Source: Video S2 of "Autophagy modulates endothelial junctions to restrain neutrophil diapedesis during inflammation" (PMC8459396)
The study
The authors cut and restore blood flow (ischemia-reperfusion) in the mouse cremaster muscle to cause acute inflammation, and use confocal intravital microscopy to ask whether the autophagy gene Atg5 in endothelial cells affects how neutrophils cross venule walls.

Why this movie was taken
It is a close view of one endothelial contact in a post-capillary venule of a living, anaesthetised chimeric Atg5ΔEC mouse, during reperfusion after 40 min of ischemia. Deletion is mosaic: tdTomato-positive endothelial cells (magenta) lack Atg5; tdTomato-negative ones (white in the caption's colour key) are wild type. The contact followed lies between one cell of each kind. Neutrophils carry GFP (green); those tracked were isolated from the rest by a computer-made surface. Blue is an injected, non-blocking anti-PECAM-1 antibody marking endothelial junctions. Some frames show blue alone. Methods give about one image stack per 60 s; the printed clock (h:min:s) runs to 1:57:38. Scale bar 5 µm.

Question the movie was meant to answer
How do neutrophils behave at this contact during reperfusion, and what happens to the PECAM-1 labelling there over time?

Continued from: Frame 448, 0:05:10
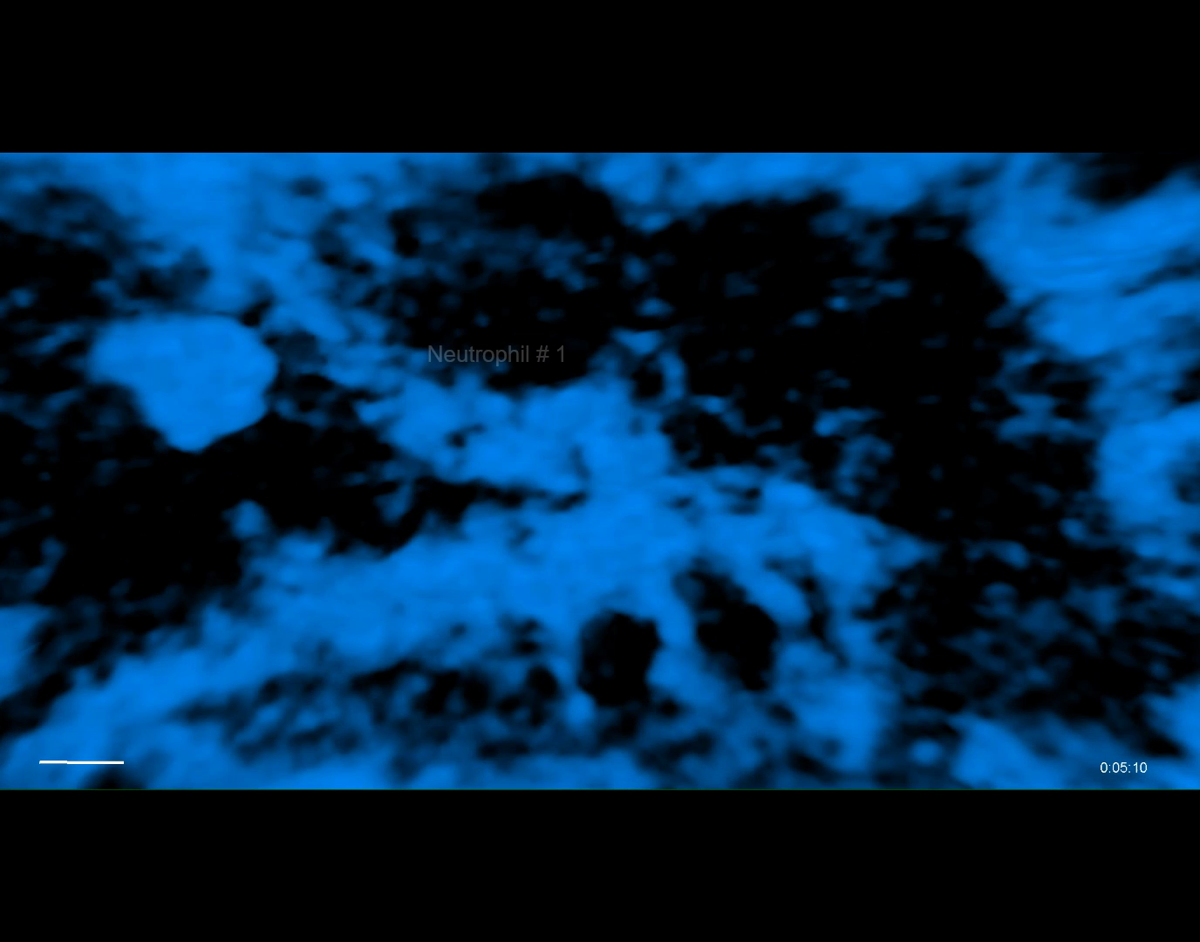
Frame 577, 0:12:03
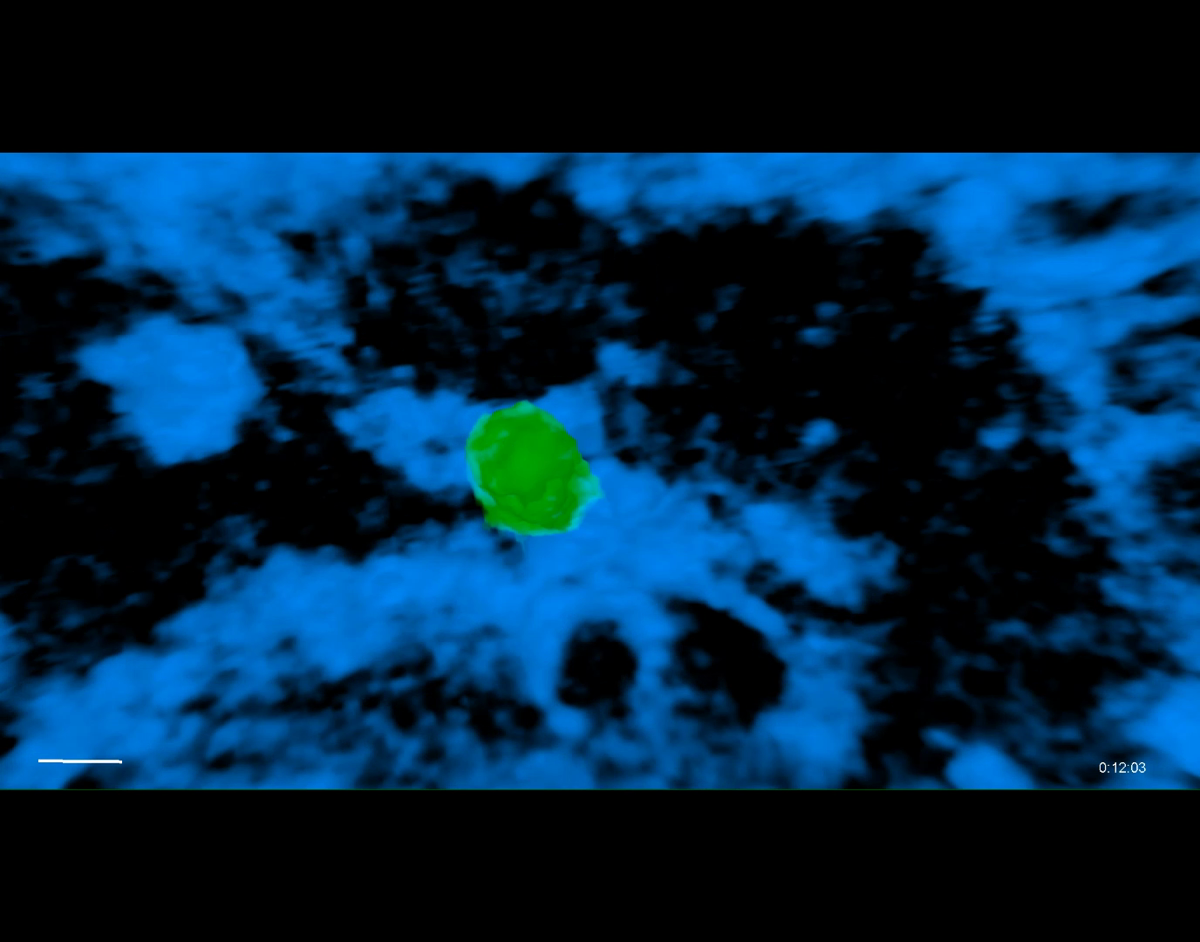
Neutrophil #1 engages the endothelial junction and changes shape there, probably as it begins squeezing through. It is displayed from 0:05:54, over the mixed border beside the broad PECAM-1 band, and measures about 10 by 8 µm. It narrows to 8 by 6 µm by 0:08:57, spreads to about 12 by 10 µm with a blunt extension by 0:09:49, then rounds to about 9 by 7 µm. Its centre wanders by only about 3 µm, as expected of a cell deforming around an opening rather than crawling along the vessel.

With the neutrophil hidden at 0:09:49, a PECAM-1 gap of about 2 µm lies beneath it, beside the authors' pore label, where only a slit 1 µm or less wide was present at 0:05:10. The neutrophil has therefore probably widened an existing weak point instead of opening an intact junction. In cultured endothelium, junctional pores average about 4 by 6 µm and the cell narrows greatly to pass (PMC4737874), so this gap would be tight. The view compresses depth, and neither completion nor direction of crossing is shown yet.

The two larger PECAM-poor areas lie across the band and persist without a displayed neutrophil, the second somewhat widened. They may be PECAM-1-poor membrane rather than pores.

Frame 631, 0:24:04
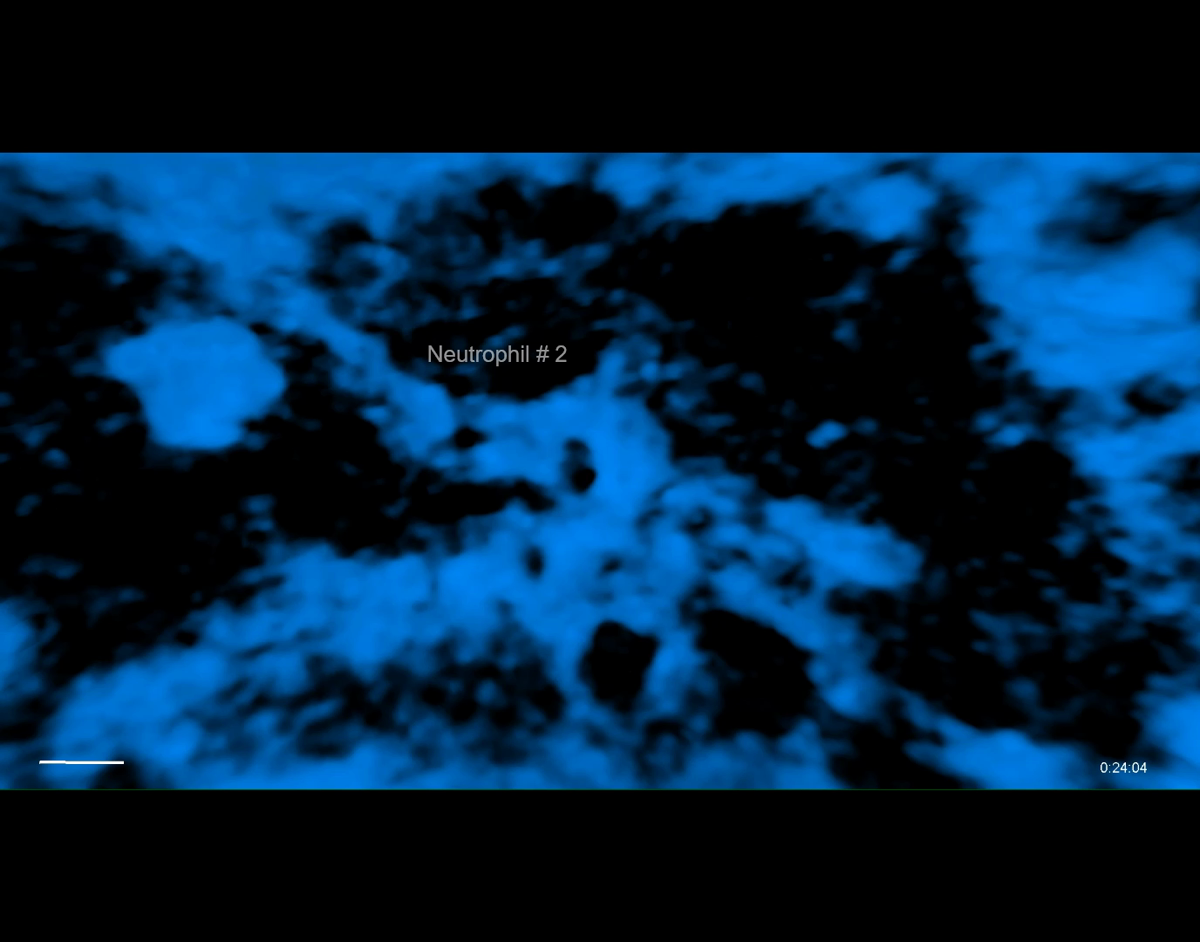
Neutrophil #1 probably finishes its passage and neutrophil #2 then goes through the same gap. At 0:13:07–0:13:50 the first cell is stretched to 13–14 µm, one part in front of PECAM-1 and the other seen through it, as expected of a cell straddling the endothelium. By 0:14:55 a cell lies about 6 µm to one side, almost wholly veiled by PECAM-1 and clear only where it passes beneath a neighbouring PECAM-poor strip, with an exposed gap about 2 by 3 µm next to it. That is best read as #1 behind the layer after leaving the pore, although its identity rests on the authors' tracking.

The captioned neutrophil #2, about 9 by 8 µm at 0:15:52, starts mostly in front. Its unobscured part, centred on the gap, shrinks to about 5 by 3 µm at 0:19:35 and 2.5 by 1.5 µm at 0:21:23, when the rest shows as a veiled piece beside it; by 0:22:16 no neutrophil is displayed. This is the picture expected of a tail following its cell through a small opening.

A gap of about 2 by 3.5 µm, rimmed by PECAM-1, remains at 0:24:04. Both cells therefore pass from the viewer's side to the far side of PECAM-1, but without the lumen identified this cannot be called outward migration. Smaller gaps have appeared nearby, while the two larger areas persist without displayed neutrophils.

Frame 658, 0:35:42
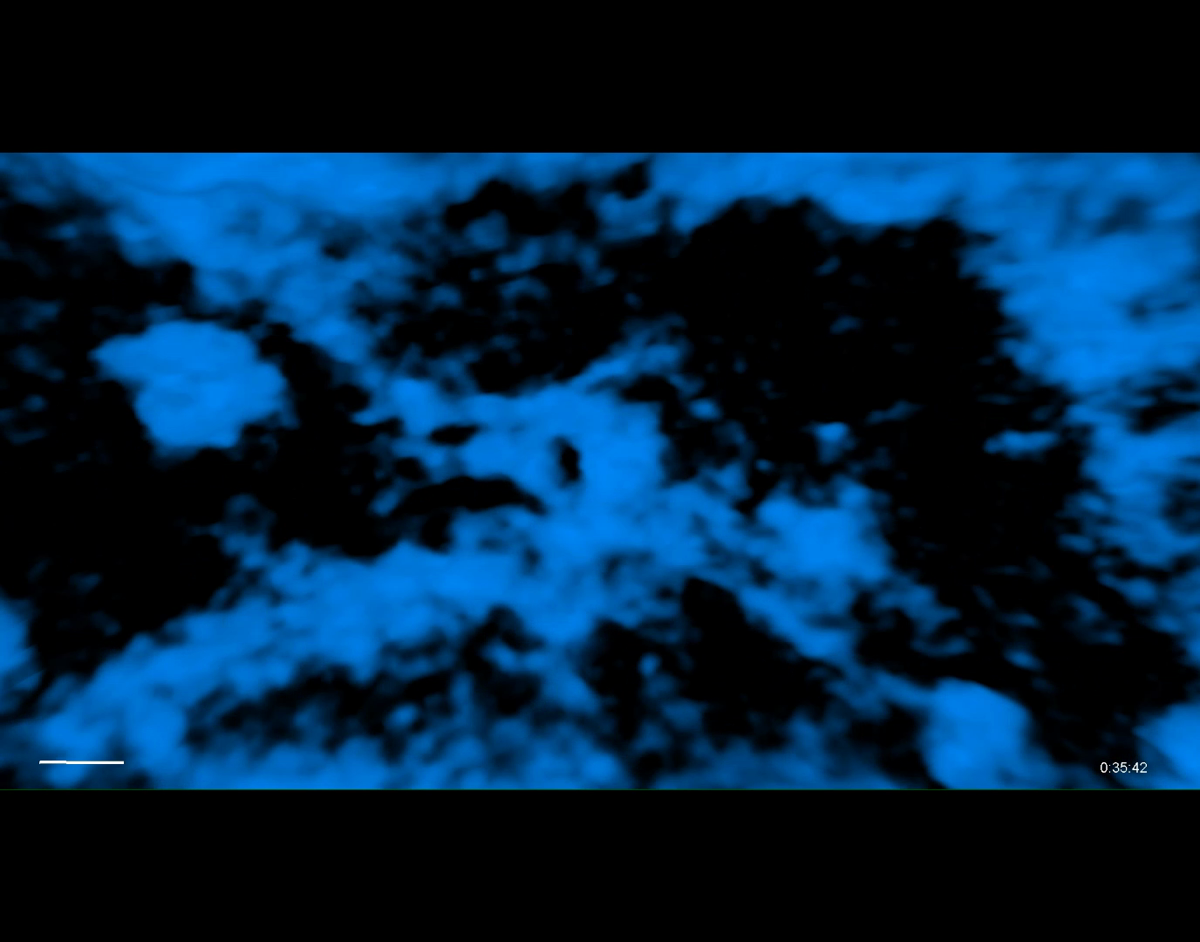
The junctional gap used by the neutrophils stays open for more than eleven minutes with no neutrophil displayed, so the endothelium has not resealed it. The gap keeps its place and PECAM-1 rim throughout; it fluctuates, shrinking to about 1 by 2.5 µm at 0:29:26 and recovering, and ends only slightly narrower, about 1.5 by 3 µm. In cultured endothelium, by contrast, pores close directly behind the migrating cell through local RhoA-driven contraction (PMC4737874). Poor junctional turnover in the Atg5-deficient partner could slow closure here, but one contact without a wild-type comparison cannot show that. PECAM-1 may also be missing over closed membrane, or a neutrophil may be present but hidden.

The junction can still rearrange nearby: the small gap just below disappears, while another beside the band lengthens. The small gaps shift more than they accumulate in this interval, with PECAM-1 coverage around the site changing only from about 70 to 67%. The two larger areas fluctuate in outline, and PECAM-1 between them becomes sparse, which still suits PECAM-poor membrane better than neutrophil pores.

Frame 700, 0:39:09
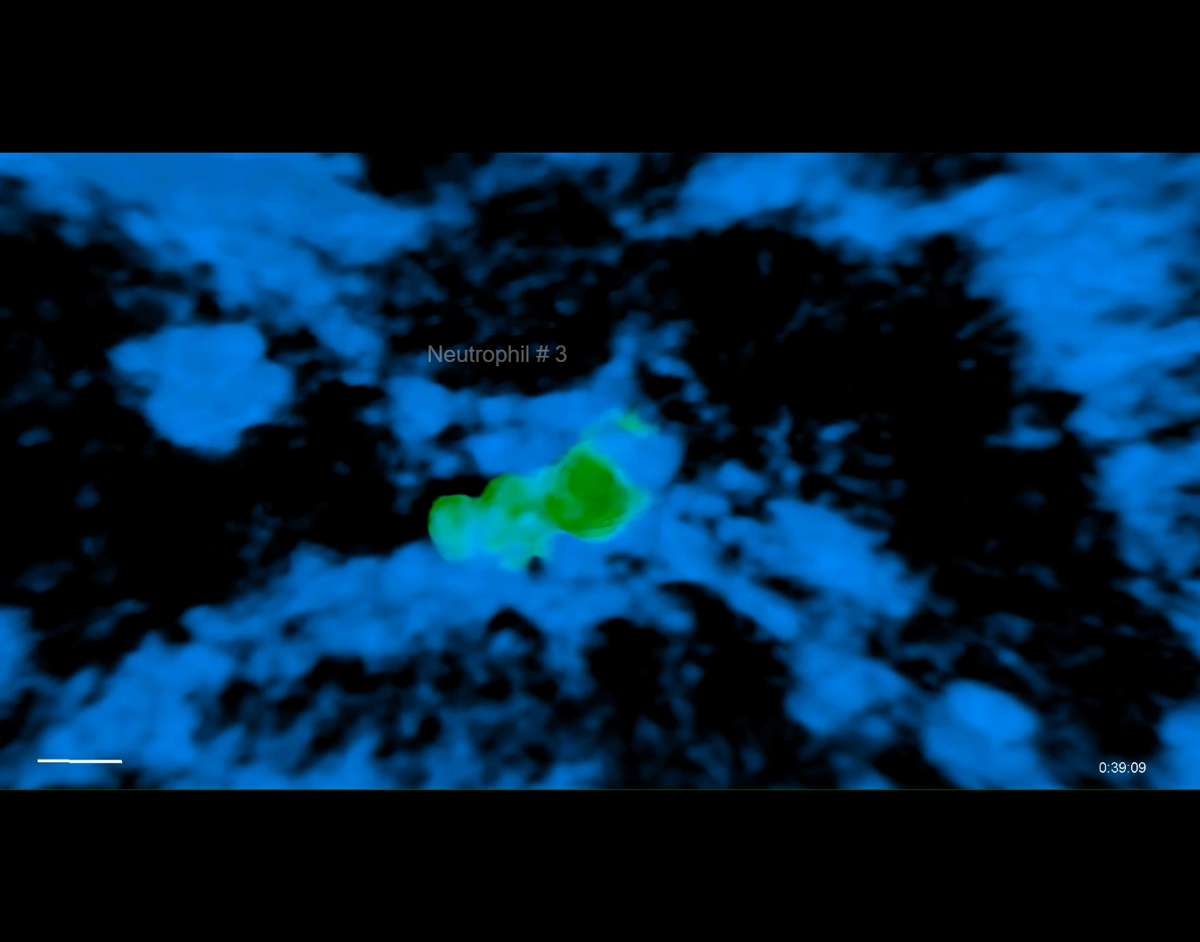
Neutrophil #3 probably enters the gap the earlier neutrophils used, which was open before it arrived. That order suggests a leukocyte can use an existing weak point instead of prising the junction apart, as in other venules where successive neutrophils cross at shared sites.

The cell is absent at 0:35:42 and sits over the gap by 0:36:49, rounded and about 7 µm across. At 0:37:05 it has two lobes spanning 13 µm, mostly in front of PECAM-1, with the waist close to the gap. A body squeezed by a narrow pore would look like this, although two touching neutrophils could too. By 0:38:24 only its middle, about 6 µm wide, is unobscured; this shrinks to about 5 µm at 0:39:09 while both ends show through PECAM-1. Most of the cell therefore appears to be moving behind the PECAM-1 layer.

Completion is not yet shown, and direction relative to blood remains unproven. The neutrophil also overlies the neighbouring elongated gap, which could contribute.

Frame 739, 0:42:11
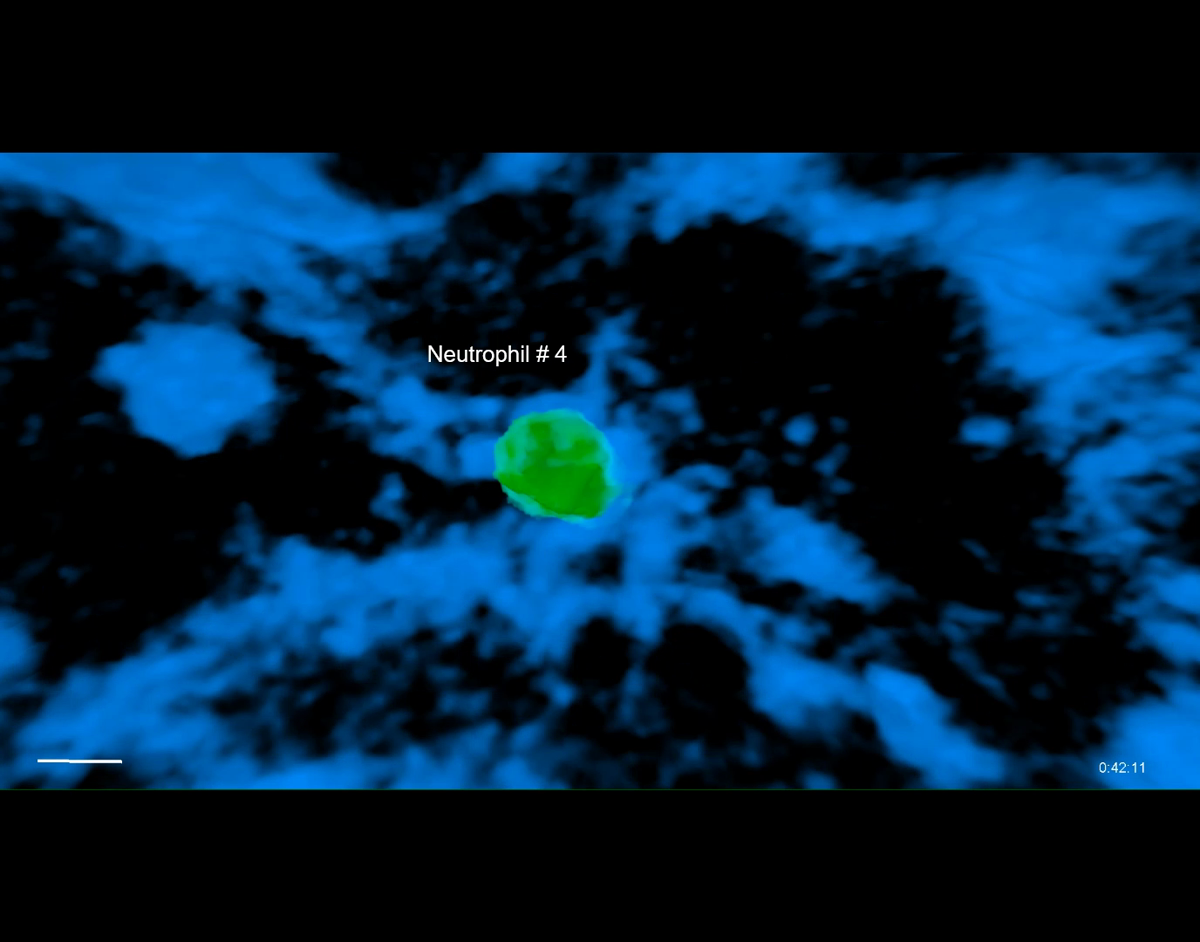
Neutrophil #4 reaches the same junctional site within about one image stack of neutrophil #3's last appearance, so the weak point probably admits cells in close succession. At 0:39:50 its rounded body, about 9 µm across, lies mostly in front of PECAM-1 and extends a short, blunt projection toward the gap, as if probing the junction before the body follows. By 0:41:03 the body has shifted closer and tapers toward that side, with PECAM-1 over parts of it. At 0:42:11 it is rounder, about 7 µm across, and its upper part shows through PECAM-1. These changes fit a cell settling into the opening, but no narrow waist or completed passage is seen.

Neutrophil #3 was last displayed at 0:39:43 still straddling the layer, so its exit was not captured, and treating #4 as a new cell relies on the authors' tracking. PECAM-1 strands again divide the two larger areas, supporting fluctuating, PECAM-poor membrane there.

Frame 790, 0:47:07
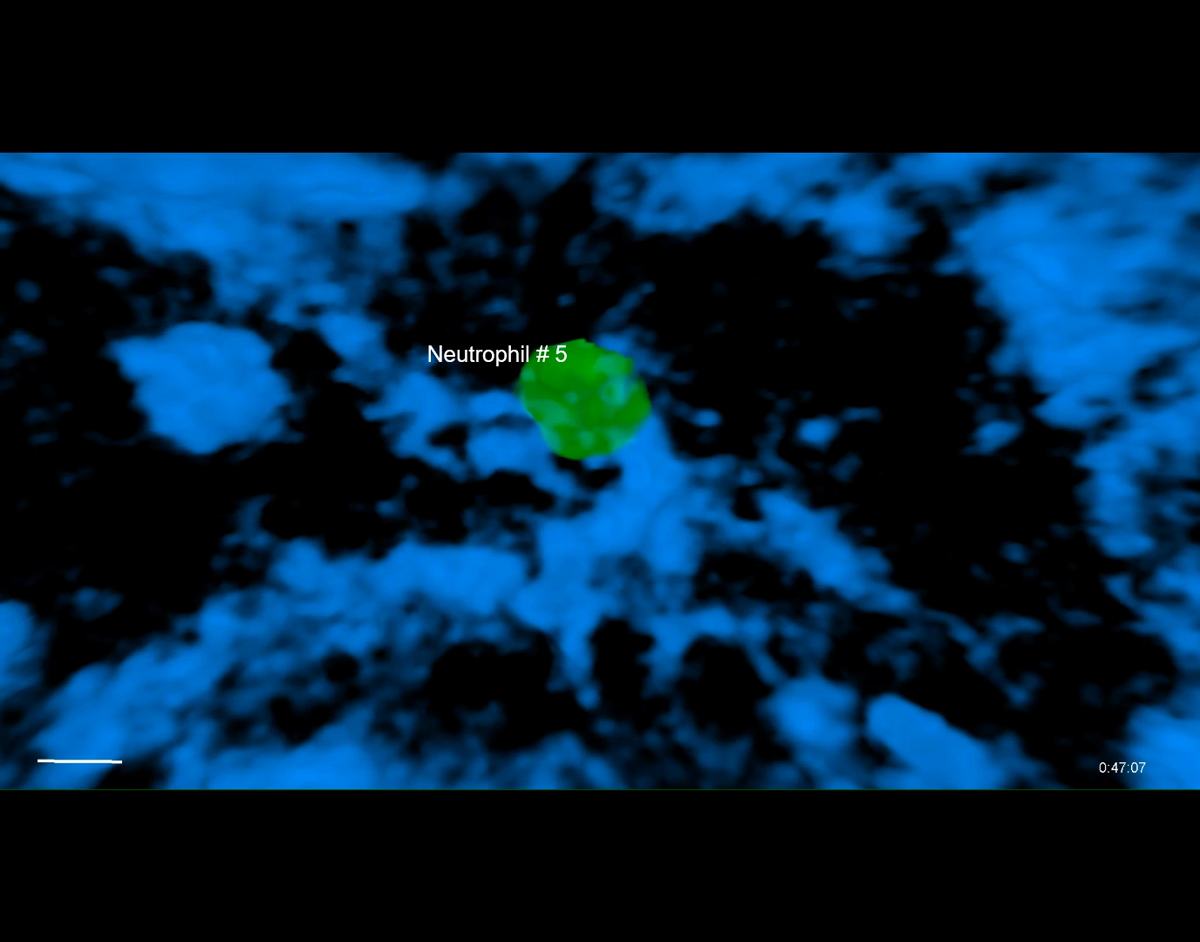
Neutrophil #5 takes over the site within minutes of #4, so this junction keeps admitting or attracting cells. At 0:42:56–0:43:42, neutrophil #4 is about 9 by 7 µm, with PECAM-1 veiling most of its rim and a short projection while its centre stays clear. This fits a body spreading behind the layer and seen through the opening. It is no longer displayed by 0:44:04, leaving an irregular PECAM-1-poor space beside a curved strand, which grows to about 5 by 2.5 µm at 0:45:12. Its passage is therefore likely, but its exit was not captured.

Neutrophil #5 appears at 0:45:51, one stack later. It is elongated, about 9 by 6 µm, mostly in front of PECAM-1 and centred some 3–4 µm from the opening, so it probably approached from beside it. By 0:47:07 it is rounder and has shifted slightly, with only patches of PECAM-1 over it. It is probably at an early stage of engagement, with no waist or crossing visible. A PECAM-1-poor gap remains exposed along its edge, consistent with incomplete resealing between visits, though whether Atg5 loss causes this remains untested here.

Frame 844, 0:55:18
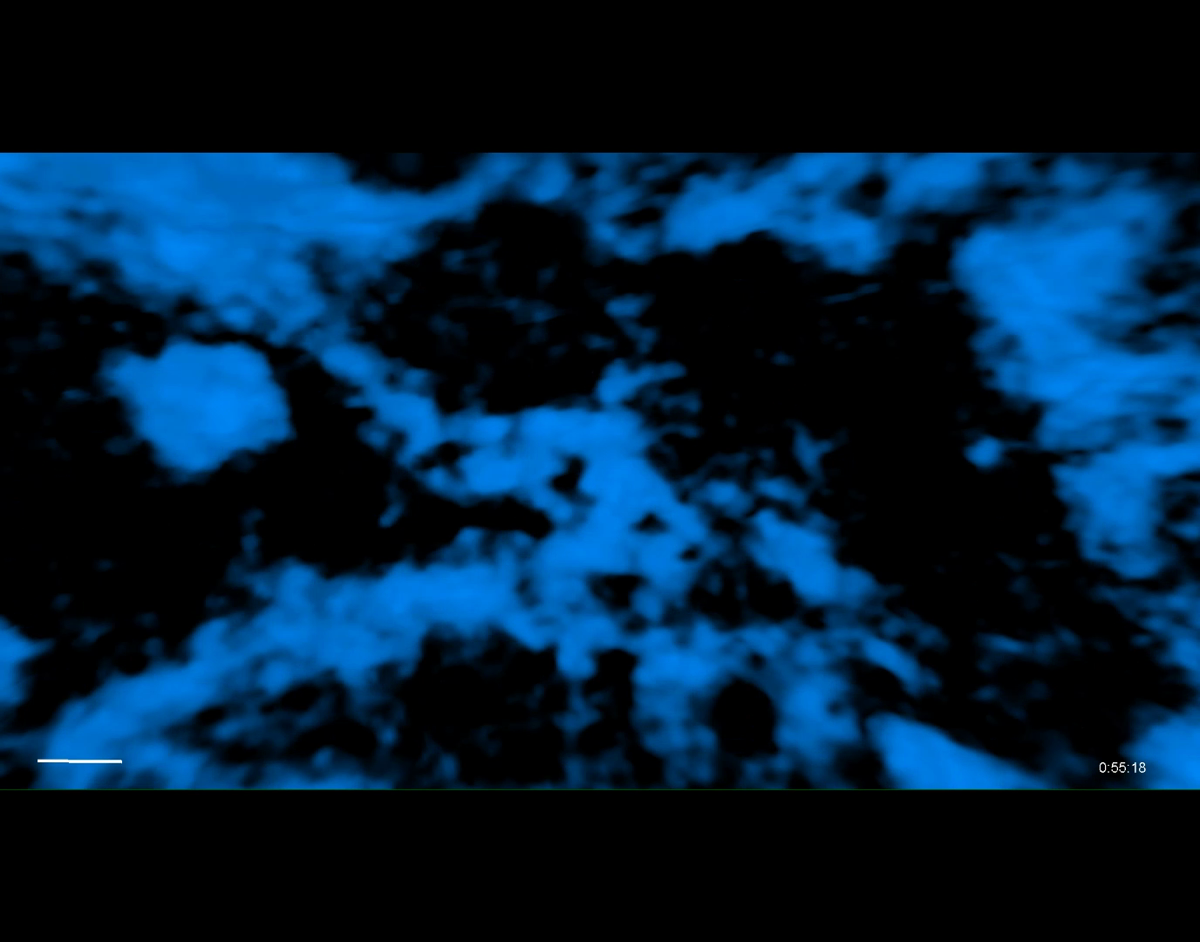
Neutrophil #5 probably completes most of its passage, in the same sequence that #2 showed. At 0:48:34 it is elongated, about 8 by 6 µm, and mostly in front of PECAM-1. By 0:50:02 PECAM-1 veils much of its rim and a narrower extension. At 0:51:12 it is rounded, with a clear centre about 4 µm wide inside a veiled rim, as expected of a body spreading behind the layer.

At 0:52:05–0:52:23 only a piece about 3 µm across remains at the opening, with a fainter one about 5 µm away. They could be the cell's trailing part and its advancing body joined out of view, but loss of part of the computed surface is also possible. No neutrophil is displayed from 0:52:58, about seven minutes after #5 appeared, close to the six minutes or so reported for crossings in other inflamed cremaster venules (PMC6303217).

The gap is then about 2.5 by 4–5 µm and shrinks to roughly 2 by 3 µm at 0:55:18. The endothelium has therefore partly narrowed the site without evident full closure. Direction relative to the lumen remains unproven.

